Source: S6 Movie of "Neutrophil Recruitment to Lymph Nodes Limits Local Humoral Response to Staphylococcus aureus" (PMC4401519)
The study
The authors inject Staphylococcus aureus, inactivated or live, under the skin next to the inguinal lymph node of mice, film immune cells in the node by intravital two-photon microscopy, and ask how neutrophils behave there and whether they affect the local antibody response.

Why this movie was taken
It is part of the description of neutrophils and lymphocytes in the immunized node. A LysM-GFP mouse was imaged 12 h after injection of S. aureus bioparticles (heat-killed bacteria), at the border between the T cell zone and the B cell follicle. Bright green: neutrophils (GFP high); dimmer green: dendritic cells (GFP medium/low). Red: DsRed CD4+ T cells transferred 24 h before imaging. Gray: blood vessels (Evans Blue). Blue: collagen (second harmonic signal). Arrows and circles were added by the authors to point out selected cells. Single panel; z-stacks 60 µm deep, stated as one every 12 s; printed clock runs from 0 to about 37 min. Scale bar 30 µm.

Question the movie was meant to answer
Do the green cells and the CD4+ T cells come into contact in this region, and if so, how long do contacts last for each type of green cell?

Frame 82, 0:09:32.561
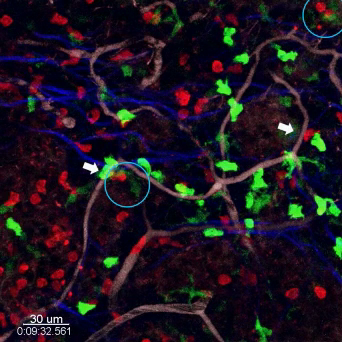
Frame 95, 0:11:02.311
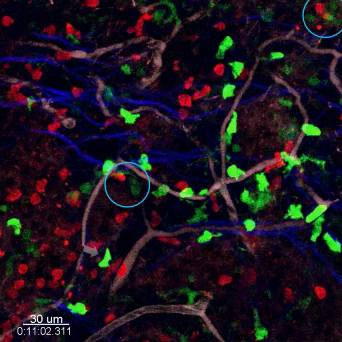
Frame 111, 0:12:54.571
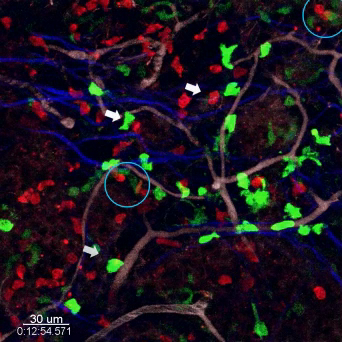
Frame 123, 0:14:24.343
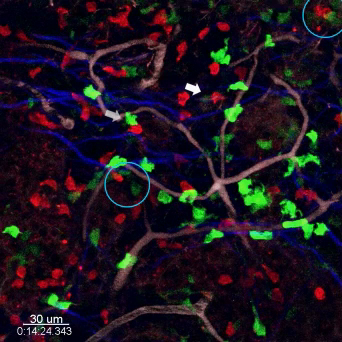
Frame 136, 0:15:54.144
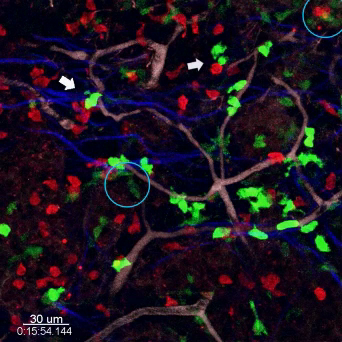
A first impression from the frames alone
Neutrophils repeatedly converge on and leave one dim resident cell, like a miniature swarm. Seen: a dim GFP cell is fairly exposed early on. Several neutrophils form a compact mass over it by about 12-15 min, open into separate cells by about 18:42, and neutrophils crowd the same area again near the end. Known: neutrophils can swarm on dying cells or microbe-laden phagocytes. Inference: the resident cell may hold bacterial particles or emit an intermittent attractant, with self-limiting swarms. Crowding where several vessels meet could also do this.

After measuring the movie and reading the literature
One brief neutrophil crowd, not repeated swarms
In one movie a few neutrophils bunch once over a dim resident cell in an immunized lymph node and separate again; the claimed second gathering is about one neutrophil, and the single bunching cannot be told apart from ordinary neutrophil traffic.

Neutrophils can swarm: they rush to a damaged or microbe-laden spot and pile up. The first reader proposed that one dim, stationary GFP cell repeatedly draws miniature swarms. The tests that would settle this, three-dimensional tracks, labeled bacteria and receptor blockade, cannot be run here, and one test I first relied on failed its control.

What is seen: the dim cell is real and stays put. Neutrophils crowd it once. Cover within about 10 µm rises from zero to 0.27-0.29 at 10-20 min and is zero by about 27 min. About three to four cells merge into a patch and are apart by frame 160. The late return is about one neutrophil, and its neighbours move away on average. So there is one convergence, on one of six dim sites measured, and no confirmed repeat.

Is that single crowd more than traffic? Shuffling start times gave equal crowds, but it also failed to detect the S2 laser swarm and the S5 corner swarm, so I discard it. Shifting track positions does better: its field maximum flags S2 and S5 but not this movie (p=0.22-0.32). At the spot itself the same test is suggestive: p=0.22 or 0.05 at the dim cell, 0.03 or below at the cluster centre. These spots were picked because a crowd was seen there, which inflates significance. The top-0.5% grid rank has the same weakness. Five nearby tracks briefly head inward at 7-10.5 min, in one of eight windows, fading when widened. In S2 the directional test gives a similar cosine on 18 tracks and cover climbs to 0.47; S5's corner swarm climbs from 0.26 to 0.83. Here there is no growth and little slowing. Vessel sites without a measured dim cell crowd too, while the other dim sites do so little.

Display adds to the impression: clipped bright cells, projected depth, duplicated frames and a possible depth change around frames 220-270.

The source paper reports larger swarms and plots an 11.9% 'Swarming' class with CD4+ T cells in Fig 2G, but describes nothing on this cell. PMC6881817 links node swarms to resident macrophages.

Conclusion: repeated swarming is not supported. Chance meeting on a shared route is more likely (about 62%) than a single aborted mini-swarm (about 30%); cause and mechanism are untested.

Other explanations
1. One tiny, aborted swarm (about 30%). For: site-level shift test and the brief inward bias, a merged mass for several minutes, swarms known in this preparation. Against: field-level test negative, only three to four cells, no growth. The S2 laser swarm gives cosine 0.41 on 18 tracks (0.6% of sites as high) and cover 0 to 0.47; the S5 corner swarm rises from 0.26 to 0.83.

2. The dim cell holds bacteria or pulses attractant repeatedly (about 4%). For: the cell stays put and cover rises again late to 0.17. Against: that rise is about one cell and local motion is outward. Loading is untested: no particle colour is listed. Faint red specks beside the cell are uninterpretable.

3. Focus or depth change alone (about 4%). Haze and vessel segments change around frames 220-270, which could empty the site at 25-32 min. Against: cells move in and out sideways.

Clipped, projected display helps make separate cells look like one mass under any of these.

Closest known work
Nearest opened: PMC4401519 (source; passages and figures): swarms in S. aureus-immunized nodes and at a laser wound. Same preparation; there the swarms are larger and not tied to one dim cell.

PMC6881817 (passages opened): neutrophil swarms in the subcapsular sinus associated with resident macrophages after influenza vaccine, compared by its authors with smaller transient swarms in other infection models. Same idea of a resident-cell focus; site and stimulus differ.

PMC8648768 and PMC7372224 (search listing only, not opened): self-limited swarming commentary; damage-core signalling.

Left as new: at most one small gathering over a dim GFP cell near the T-B border, one event, not shown to exceed chance across the field.

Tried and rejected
Random start times: withdrawn, because it misses the S2 and S5 swarms. Random position shifts: field maximum detects S2 and S5, not S6; site-level values lean toward a real cluster but are post hoc. Grid-site rank (top 0.5%) is also post hoc. Directional bias: one of eight windows positive. Slowing near the cell: slight. Red-channel loading check: uninterpretable. S5 dim network: cover without crowding.

Cannot be run: three-dimensional tracks, bacterial loading of the cell, LTB4 receptor or CXCR2 block. Crowded cells break tracks (494 fragments), so weak attraction is not excluded.

